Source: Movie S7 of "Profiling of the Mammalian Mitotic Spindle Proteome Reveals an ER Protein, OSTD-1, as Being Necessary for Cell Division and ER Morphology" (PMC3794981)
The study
The authors took proteins found in the mitotic spindle proteome of hamster (CHO) cells, identified their C. elegans counterparts, and used feeding RNAi to screen them for roles in the early embryo. One candidate, OSTD-1, was studied further by live imaging. It is the worm ortholog of RPN2/ribophorin II, a transmembrane endoplasmic reticulum protein of the OST complex, which carries out N-linked glycosylation.

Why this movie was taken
It is one example of an early embryo from worms fed ostd-1 RNAi bacteria for 48 h; a control embryo is in a separate movie. The strain (TY3558) expresses TBB-2-GFP (tubulin, marks microtubules) and GFP-HIS-11 (histone, marks chromosomes). Both are GFP, so they appear together in one greyscale channel. Single panel, rotated and cropped; spinning disk confocal, one image every 10 s, 162 frames (about 27 min at that interval). This embryo was dissected in Egg Salts buffer and mounted on an agar pad. No clock or scale bar is printed, and the embryo's orientation is not labelled.

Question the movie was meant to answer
How do the microtubules and chromosomes behave during cell division in an embryo depleted of OSTD-1?

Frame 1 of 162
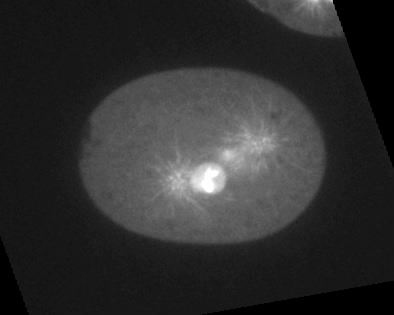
This is an early *C. elegans* embryo, still one undivided cytoplasm with no furrow in this plane. Normally the sperm brings in the centrosomes, the maternal and paternal pronuclei meet, and the centrosomes build a bipolar spindle. That spindle aligns and separates the chromosomes, then its midzone and asters tell the cortex where to cut. Tubulin-GFP and histone-GFP share one channel, so radiating fibres are read as microtubules and compact bright masses as chromatin. OSTD-1 helps glycosylate proteins entering the ER, so its loss could affect division indirectly, through the ER network around the spindle, membrane and secreted proteins, or the eggshell. The test is whether spindle assembly, segregation and cytokinesis still work.

The cell already has two well-separated microtubule asters, but no spindle joins them. Highly condensed chromatin sits inside a rounded body beside one aster, whose smooth outline and diffuse histone signal suggest a nucleus not yet opened to the spindle. A small, fainter spot lies between that nucleus and the other aster, only about 12% of the embryo's length from the nucleus's centre; it is possibly chromatin of a second nucleus out of focus. The cell could be a zygote in late prophase whose pronuclei lie close together without being properly joined, or one that has already failed a division. A single plane cannot decide between these, and later frames should.

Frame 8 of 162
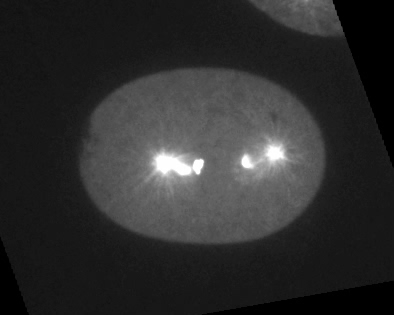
The embryo has entered mitosis, and the two chromatin sets are parting: each centrosome seems to be building its own half-spindle rather than sharing one. Over about 70 s, the histone haze around the condensed chromatin is lost between the third and fifth frames. The nuclear envelope has therefore probably become permeable, exposing the chromosomes to microtubules. Two chromatin masses from that nucleus swing into line with the nearer aster, and a dense bridge links the closer one to it, probably kinetochore fibres.

The faint spot beyond the nucleus stays with the other aster and sharpens into a compact mass, supporting chromatin that was initially out of focus. As it does, its distance from the first set doubles, from about 12% to 23% of the embryo's length. Unjoined pronuclei being pulled apart by their own asters would explain this, although an earlier failed division remains possible.

Both centrosomes brighten and tighten as expected at mitotic entry, though focus changes probably add to this. They also move apart, by about a fifth, and line up closer to the long axis, so cortical pulling probably still works. No microtubule bundle spans the gap in this plane, and chromosomes tied to one pole cannot biorient.

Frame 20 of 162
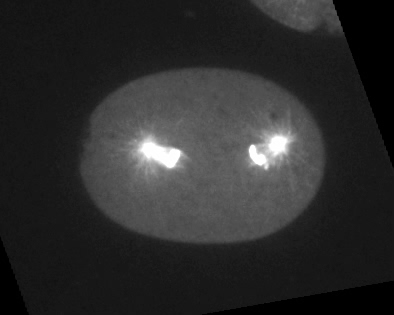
The two centrosomes now work as separate units, each holding its own chromosomes, so the cell has two monopolar half-spindles instead of one shared spindle. Beside one aster, the two chromatin masses join within about 20 s into a single block, still tied to the pole by dense fibres. Short fibres taper beyond that block but reach no second aster, perhaps microtubules nucleated near chromatin or growing past it. At the other aster, the compact mass spreads into a bar lying roughly across the pole-chromosome axis, as expected if kinetochore pulling is balanced by outward pushing on chromosome arms.

The gap between the chromatin sets widens over the two minutes from about 23% to 35% of the embryo's length. The first aster moves outward with its chromosomes, while the second set's chromosomes draw about a quarter closer to a pole that barely moves. With no visible midzone resisting it, cortical pulling probably carries the first unit; shortening kinetochore fibres probably draw in the second set, though tilt could contribute. This is not anaphase, since the sets were apart from the start and neither visibly splits. The second aster's temporary dimming is probably focus drift. No furrow has formed.

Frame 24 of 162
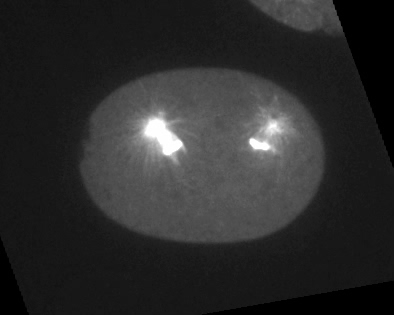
The two half-spindles are still in a metaphase-like state, but the forces positioning them have become unbalanced. Both swing toward the same flank. The first unit goes in two steps, one in the first 10 s and another in the last 10 s, with a pause and a slight retreat between; the second tilts that way more gradually, then makes its main jump in the last 10 s. Each pole moves farther than its chromosomes, so the units tilt as well as shift. Stronger cortical dynein pulling on astral microtubules on that flank would do this, leading from the pole while the chromosomes trail. Because both jump together in the last 10 s without a visible spindle linking them, cytoplasmic flow or a slight roll of the embryo inside its shell could also contribute; the first unit's separate early step is better explained by its own pulling.

Chromosome attachments survive the movement: the second unit's chromatin turns with its pole and stays a crosswise bar, while the first remains a block with fibres tapering beyond it. Neither set splits, so anaphase is still not visible. The second aster abruptly looks loose and dim, probably because its centrosome has left the focal plane; early centrosome disassembly is less likely while the other stays compact. No furrow has begun.

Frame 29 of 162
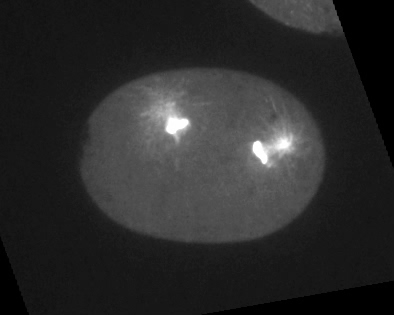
The second half-spindle is rocking. Its pole swings close to the flank within about 20 s, then over the next 30 s sweeps back toward the long axis and the near end of the cell. The chromatin bar turns with it at a nearly constant distance, so kinetochore attachments probably hold and the unit moves as one rigid body. In normal zygotes, cortical dynein produces similar rocking from late metaphase into anaphase, strongest at the posterior pole. This could therefore be the posterior unit, but polarity is unmarked.

The first unit keeps drifting toward the flank without swinging back. These separate paths make the shared flow or embryo roll I considered earlier less likely, and fit two mechanically uncoupled units.

The second centrosome briefly returns compact and bright, supporting focus loss rather than disassembly. The first aster now loses its dense centre, probably by leaving focus too, though pericentriolar material could be dispersing. Neither chromatin set visibly splits, and no furrow forms.

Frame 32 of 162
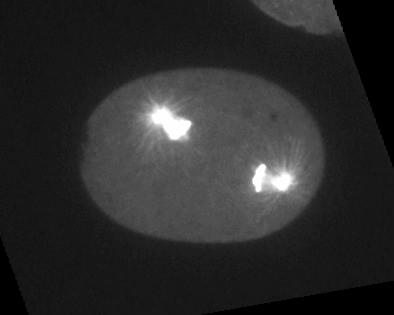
The second half-spindle is still rocking: over 30 s its pole crosses the long axis steadily toward the opposite flank. The pole travels farther than its chromosomes, so the unit pivots as it moves, with pole-to-chromatin distance nearly unchanged. Cortical dynein probably now pulls harder from the new side while shortening microtubules weaken pull from the old one, as in normal zygote rocking. Fibres splaying back toward the flank it left show that astral contacts with that side could remain.

The first unit now swings too, correcting my view that it only drifts: its pole shifts toward the nearest end and back toward the long axis while its chromatin hardly moves, much like a pivot. Its centrosome returns compact and bright, so the earlier loss was focus, not dispersal of pericentriolar material. The unequal movements again suggest uncoupled units.

The second chromatin bar bows briefly but does not split, the first stays a block, and no furrow appears. Rocking has therefore begun without visible chromatid separation.

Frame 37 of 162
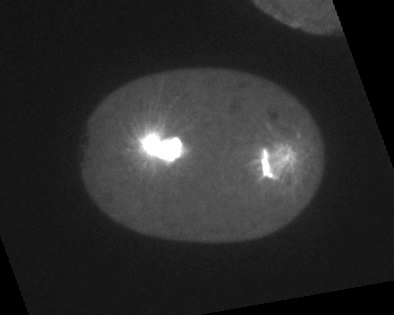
The second half-spindle reverses its swing: over about 20 to 30 s it continues toward the opposite flank, stalls, then returns to the long axis in about 20 s, fastest in the last 10 s. Cortical dynein probably still pulls on alternating sides. The first unit stays almost still, then its pole and chromatin both shift toward the long axis as the second moves the other way. These opposite movements argue against simple sideways flow, though the embryo's rolling could shift units at different depths.

Pole-to-chromatin distance stays nearly constant in both units, so attachments probably hold. The second unit's brief swelling and filled gap resolve back into a bar, so they fit a focus change rather than chromatid separation.

The chromosomes have remained condensed for about 5.5 min since the probable envelope breakdown. In the control embryo with the same markers, sister chromosomes separate about 2.5 min after the nuclei lose their histone haze, if its frames are also 10 s apart. The spindle checkpoint may be delaying exit because monopolar attachments lack tension. Alternatively, anaphase has begun biochemically but a single pole cannot separate sisters. No furrow appears.

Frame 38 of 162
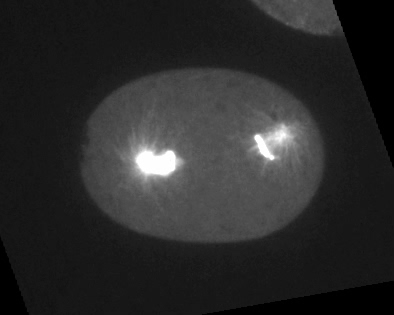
Both half-spindles make a fast, opposite swing within 10 s: the first sweeps toward one flank while the second continues its return across the long axis toward the other. Each chromatin mass shifts by about 7% of the embryo's length, and its pole moves and turns with it, so kinetochore attachments still appear to hold. Unequal dynein pulling on astral microtubules probably drives this, as in normal zygote rocking.

The two units turn through similar angles and their chromatin sets stay about the same distance apart, almost like one body rotating about the cell centre. This weakens my earlier view that they are fully uncoupled. They could be linked by drag through the cytoplasm or by microtubules too sparse to see. The outline and one nearby dark inclusion barely move, which argues against rotation of the whole embryo.

The second chromatin bar remains narrow and straight, without visible sister separation, and no furrow forms. Its centrosome looks more compact again, probably because it is back nearer focus.

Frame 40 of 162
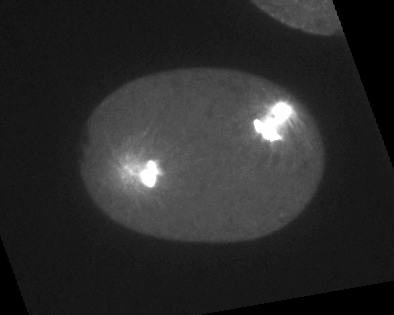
The two half-spindles are being pulled apart as well as sideways. Over 20 s the first unit moves toward its end of the cell while edging to one flank, and the second swings farther toward the opposite flank, its pole now close to the cortex. The chromatin-to-chromatin gap grows by roughly a quarter to a third, so my comparison with one rotating body no longer fits. Cortical dynein probably pulls each unit independently, with little or nothing holding them together. Long astral fibres from the second pole run toward the nearby cortex, where they could carry such force.

Pole-to-chromatin distance barely changes in either unit, so the wider gap comes from moving whole units, not from chromosomes shortening the distance to their poles. The second chromatin bar now looks thick and lobed, but this unit faded and then brightened within 20 s as the first aster dimmed, so the units probably lie at different depths or tilt through the focal plane. I would not call this sister separation yet. There is still no midzone or furrow.

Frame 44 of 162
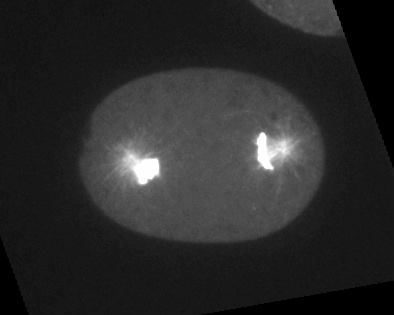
The second half-spindle gives up its position near the flank and swings back to the long axis. Its pole lingers by the cortex for about 10 s, then returns over the next 30 s, travelling farther than its chromosomes, so the unit pivots. Cortical pulling has probably weakened or detached on that side. The first pole tilts the opposite way, mainly in the last 10 s, and the chromatin gap narrows slightly, so the widening I described was not a sustained separation.

The second unit's thick, lobed chromatin resolves into one narrow bar across the pole-chromosome axis, so it was not sister separation. Its aster dims abruptly and returns looser, probably because the centrosome is still off the focal plane, though early dispersal of pericentriolar material is now worth watching for.

A faint, curved fibre, probably a long astral microtubule, arcs past that bar toward the cell centre but does not visibly reach the other unit. About 6.5 min after probable envelope breakdown, both sets remain condensed, with no midzone or furrow.

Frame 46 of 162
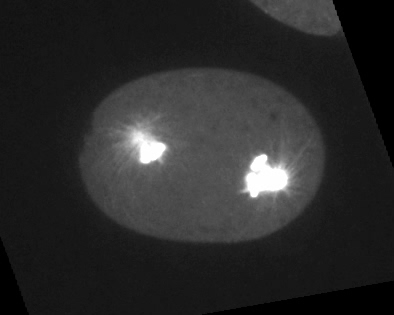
Both half-spindles make another fast swing to opposite flanks, again moving as whole units. Over 20 s, the second unit crosses the long axis by about 10 to 12% of the embryo's length, at similar speed in each interval, while the first moves a little less the other way. In each, the pole travels slightly farther than its chromosomes, so cortical dynein probably still leads from the asters. Repeated opposite swings keep weak mechanical coupling possible, but no microtubule bundle joins the units.

The second centrosome returns compact and very bright, with astral fibres radiating toward its end of the cell, so its loosening was focus loss, not the pericentriolar dispersal I raised. Dense, probably kinetochore, fibres fill the space to the chromosomes.

Its chromatin bar now shows a notch between two lobes, visible in two successive frames. The lobes lie side by side across the pole axis, so this looks more like grouped or tilted chromosomes than sisters moving to opposite poles. Chromatin stays condensed; no midzone or furrow forms.

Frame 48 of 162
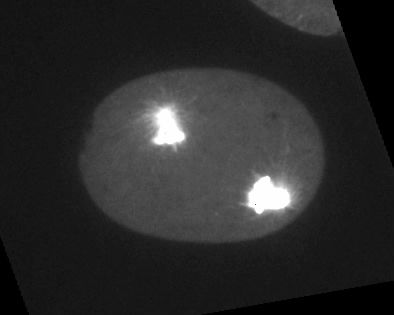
Cortical pulling, probably by dynein on astral microtubules, carries both half-spindles farther toward opposite flanks, continuing the swing already under way. The first unit's pole moves about 14% of the embryo's length over 20 s, partly toward the cell centre, while its chromosomes move about 9%, so the unit pivots behind its leading aster. The second drifts slowly, then shifts faster in the last 10 s and turns much less. The chromatin sets stay about equally far apart, so weak coupling remains possible, although still no microtubule bundle joins them.

The first unit's chromosomes now appear as a bar across the pole axis, joined to the centrosome by a cone of probable kinetochore fibres. My earlier "block" was therefore probably a similar plate seen at another angle. Both sets seem to align against a single pole.

The notch in the second bar fills in, arguing against sister separation, though signal saturation may hide small gaps. About 7 min after probable envelope breakdown, neither anaphase nor a furrow is visible.

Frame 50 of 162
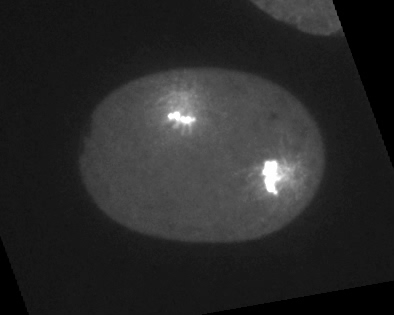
Both half-spindles now shift toward the same flank, breaking the opposite swings: the second gives up its flank position and heads back toward the long axis while the first goes closer to the cortex. Each chromatin set moves about 9 to 10% of the embryo's length and their gap hardly changes. The first moves mostly in the first 10 s and the second in the next, so separate cortical pulls probably drive them, though weak coupling remains possible.

Each aster loses its dense centre in turn. They have recovered before, so tilting out of focus is likeliest, but pericentriolar dispersal at mitotic exit is possible.

With less glare, the first plate resolves into a row of condensed lumps, probably chromosomes, with short fibres projecting from the side away from its pole. Worm chromosomes are holocentric, so these may be microtubules at outward-facing sister kinetochores with no opposite pole to reach. Neither plate splits, and no furrow forms.

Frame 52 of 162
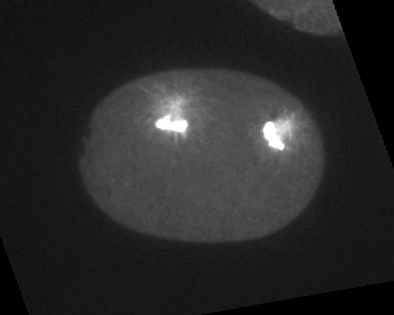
The second half-spindle crosses the long axis and joins the first on the same flank. Its chromosomes travel about 17% of the embryo's length in 20 s, somewhat faster in the first 10 s. The unit turns as it goes, and its fibres now fan toward the nearby cortex, so cortical dynein probably pulls the aster and the chromosomes follow. The first unit hardly responds to the fast phase, then slips slightly away from the flank. That favours mostly independent pulling, although the chromatin gap stays nearly constant and weak coupling remains possible.

The first aster regains part of its dense centre and radiating fibres, making tilt or focus loss likelier than pericentriolar dispersal. Its lumpy plate thickens into a bar, probably by the same tilt, while short fibres persist on the side away from the pole.

About 8 min after probable envelope breakdown, the chromosomes remain condensed. Neither plate divides along its pole axis and no furrow forms, so a prolonged, metaphase-like state continues.

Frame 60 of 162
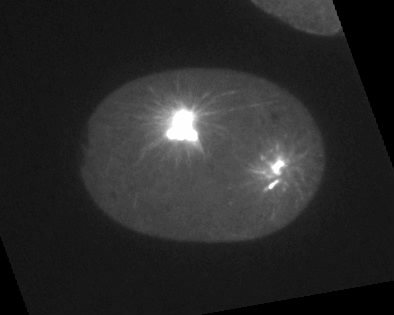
The two half-spindles now behave differently: the first settles while the second turns and its chromatin breaks up in this plane. Over 80 s the first unit only creeps toward the cell centre, its plate still whole and facing one pole. Its centrosome returns compact and bright, ruling against the pericentriolar dispersal I raised earlier. Its astral microtubules now look longer, some reaching about a third of the embryo's length. In normal zygotes asters enlarge around anaphase, so this could hint at mitotic exit, but better focus could also reveal them.

The second unit moves back across the long axis. Its bar becomes jagged by about 30 s, then shrinks to a small cluster, and ends as two separate condensed pieces among radiating fibres. The unit has probably tilted so that the plane cuts only part of its plate. Scattering chromosomes or sister separation are possible, but the pieces show no movement to opposite poles. About 9 min after probable envelope breakdown, chromatin remains condensed and no furrow forms.

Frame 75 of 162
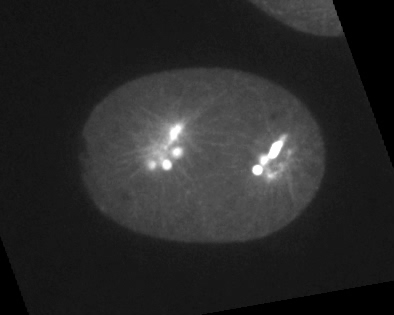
Both half-spindles now appear to be leaving mitosis without segregating their chromosomes. Rocking gives way to slow drift, and the second unit's chromatin reassembles into a bar within 30 s, so the two pieces in my last note were probably a tilted plate. Over the next two minutes both plates become beaded; the first then breaks into three smooth, rounded bodies, mostly in the last 50 s, while the second yields a round body beside elongated chromatin. Chromosome groups are probably decondensing into separate micronuclei, though no nuclear envelope is visible.

The first centrosome loses its dense core and ends elongated, while the second becomes a ragged arc. Because these changes persist alongside the chromatin rounding, they favour pericentriolar disassembly, perhaps aided by cortical pulling. Probable kinetochore fibres fade and the first chromatin lies farther from its pole, unlike poleward anaphase movement. Long, thin astral microtubules now cross the cell centre, but no organised midzone or furrow forms.

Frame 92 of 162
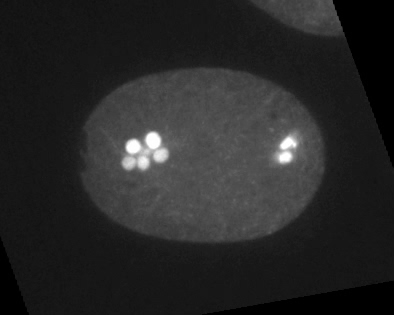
The embryo is completing mitotic exit without dividing: the first unit's chromosomes are becoming separate micronuclei instead of one nucleus. Its three rounded bodies swell throughout, and their histone signal becomes more even, as expected when chromatin decondenses inside re-formed envelopes importing protein, though no envelope is labelled. Two brighter bodies become clear near the former aster within about 30 s, probably entering the focal plane, making five. Groups left scattered around a single pole may have been enclosed separately.

The first aster fades over about 80 s, and long astral microtubules are almost gone by the end, supporting the pericentriolar disassembly I proposed. A faint spot among the micronuclei could be a centrosome remnant.

The second unit's arc also disappears, but its chromatin remains compact and irregular, so it may be lagging or tilted. Both sets drift steadily toward opposite ends, probably through residual pulling or cytoplasmic flow, as no midzone pushes between them. No furrow forms almost 15 min after probable envelope breakdown.

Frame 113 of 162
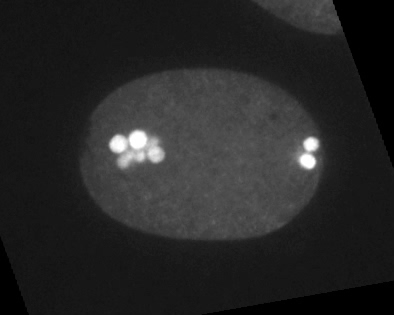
The second unit now catches up in mitotic exit: its irregular chromatin resolves into two smooth, round bodies, one by about 110 s and the other by about 170 to 210 s. This supports delayed decondensation, although tilt could still have hidden its earlier shape. The bodies are probably micronuclei with re-formed envelopes.

They also move about 9% of the embryo's length toward their end, mostly in the first 70 s, then slow beside the cortex. Short fibres radiate around them and fade late. Cortical dynein could be pulling these microtubules and any remaining centrosome, with the cortex limiting further movement, though flow could contribute.

The first unit's micronuclei stay clustered without visible fusion. The brighter ones enlarge slightly, while lower ones blur and a faint extra lobe appears, probably as the cluster tilts. Long asters have not regrown, and no midzone or furrow forms about 18 min after probable envelope breakdown, leaving both chromatin sets in one cytoplasm in this plane.

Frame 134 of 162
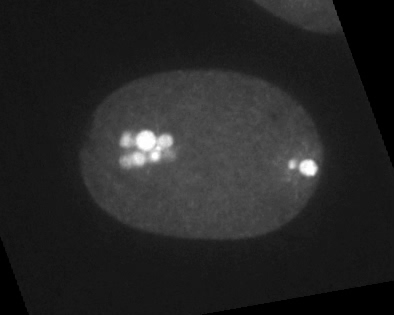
The embryo now seems to be in the next cell cycle without having divided, with nuclei growing and microtubules starting to regrow. Beside the second unit's nucleus, on the side facing the cell centre, a small spot appears by about 70 s and brightens, mostly over the last minute. It ends as an oval body, while most of the new faint fibres lie to either side of it and its neighbour. It is therefore more likely a small micronucleus coming into focus than a centrosome, though in a shared channel a centrosome recruiting pericentriolar material and tubulin would look similar at first.

That unit's other micronucleus fades in place between about 70 and 100 s without merging with its neighbour, so it probably left the focal plane. The remaining one enlarges slightly, consistent with continued nuclear import.

The first unit's micronuclei rearrange as the cluster shifts slightly toward the cell centre and probably rolls; the largest swells, and none visibly fuse. Tiny bright points among them could be centrosomes or small chromatin bodies. Chromatin stays rounded, and no furrow forms about 21.5 min after probable envelope breakdown.

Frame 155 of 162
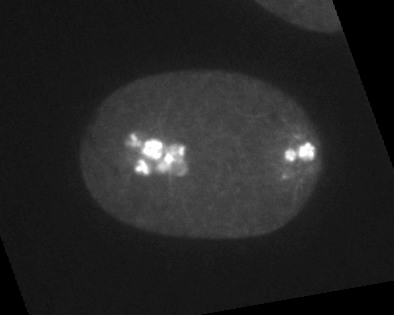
The embryo is entering another mitosis without having divided: chromatin recondenses inside the micronuclei while microtubule asters regrow. The first unit's bodies stay mostly smooth for about 70 s, then become lumpy. By the end several are irregular clumps while one neighbour is still faint and rounded, so the micronuclei may be condensing out of step, though depth could contribute. Some lose their surrounding histone haze, possibly because their envelopes are becoming permeable.

The small spot beside the second unit's nucleus grows into a round body and then turns lumpy, confirming a micronucleus. Fibres now fan from both sides of that pair, with a small bright point on each side at times, perhaps separated daughter centrosomes. In the first cluster, fibres radiate around a brightening point among the micronuclei, a likelier centrosome. The second unit shifts toward one flank, mostly in the last 100 s, perhaps as astral pulling resumes.

No shared spindle or furrow is visible, so the cell cycle continues despite failed segregation and cytokinesis.

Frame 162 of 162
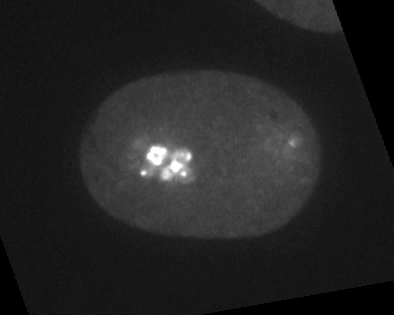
The embryo continues into a second mitosis without having divided, and its two chromatin sets still behave as separate units. In the first cluster, the largest micronucleus resolves into bright lumps around a darker centre, as expected when condensing chromosomes line the nuclear envelope in prophase. Several neighbours keep a diffuse histone haze, so my suggestion of envelope permeabilisation does not yet hold for the whole cluster. Fibres still radiate from the bright central point, supporting a centrosome, and the cluster barely shifts.

The second pair moves toward the cell centre and one flank, mostly in the last 30 s. The smaller body vanishes, then the larger shrinks to a faint spot. Chromatin is unlikely to disappear that fast, so the pair has probably been carried out of the focal plane by astral pulling.

About 26 min after the first probable envelope breakdown, no shared bipolar spindle or furrow is visible. In this embryo, the cell cycle has run on without segregation or cytokinesis; one embryo cannot show how OSTD-1 loss causes this.

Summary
In a normal *C. elegans* zygote, two centrosomes build one bipolar spindle that separates sister chromosomes and directs the furrow. Here the chromatin started in two neighbouring places (0 min), one mass in a nucleus beside one aster and a fainter spot between it and the other aster. As the envelope probably broke down (about 20-40 s), the two sets moved apart, doubling their separation by 70 s and reaching about a third of the embryo's length by 3 min. Each centrosome captured its own chromosomes, making two half-spindles with no visible bundle between them. From about 3.5 to 9 min these swung repeatedly, poles usually leading, probably through cortical dynein pulling on astral microtubules. Chromosomes stayed condensed, often as a plate facing one pole.

By 12 min the centrosomes lost their dense cores and chromatin rounded up without segregating. Micronuclei then swelled as asters faded (about 15 min), with the second set lagging until about 18 min. Microtubules began regrowing by about 22 min and chromatin recondensed from about 23.5 min to the end. No furrow appeared, so the cell cycle continued in one undivided cytoplasm.

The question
In this embryo, microtubules form strong asters and attach to chromosomes, but they build two monopolar half-spindles instead of one spindle (frames 8-52; clear in 32 and 46). Chromosomes condense and form plates, yet never visibly segregate. They become several micronuclei (75-113) and condense again (155-162). Cytokinesis does not occur in the imaged plane. In the separate control embryo with the same markers, joined pronuclei form one bipolar spindle, sister chromosomes separate and a furrow cuts the cell.

The movie answers the descriptive question clearly for this embryo, but only partly for OSTD-1 depletion. It starts just before the two chromatin sets part, so it does not show whether pronuclei had met. Another ostd-1 RNAi embryo from this study, with its ER labelled, shows pronuclei touching and then parting with their asters before forming separate groups of nuclei. Failed pronuclear joining is therefore the likeliest origin here, though unproven. The shared GFP channel, single plane, one embryo and lack of a membrane or envelope marker limit attribution to OSTD-1.

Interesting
1. Two widely separated asters induced no visible furrow. In other *C. elegans* work, asters and midzone can each induce furrowing (PMC9799973). The cortex or membrane may therefore be defective, or aster signalling may have been weak or mistimed. Confidence: high for absence in this plane, low for cause. Image myosin and RhoA activity in three dimensions, and test eggshell permeability with a dye.

2. Chromatin rounded up about 11.5 min after probable envelope breakdown, against about 5 min in the control if its frames are also 10 s apart, and without segregation. Monopolar spindles activate the checkpoint in two-cell worm embryos (PMC13104992), so a checkpoint delay followed by exit is plausible. Confidence: moderate. Deplete MDF-1/Mad1 or MDF-2/Mad2 and time cyclin B loss and separase activity.

3. The first unit formed at least five bodies and the second at least two, apparently exiting mitosis later. Chromosome scattering or unequal chromatin content could cause separate nuclear envelopes; local differences could affect timing. Confidence: moderate for multiple micronuclei, low for unequal timing because of depth. Image two-colour histone and envelope markers with z-stacks and count chromosomes, starting from meiosis.

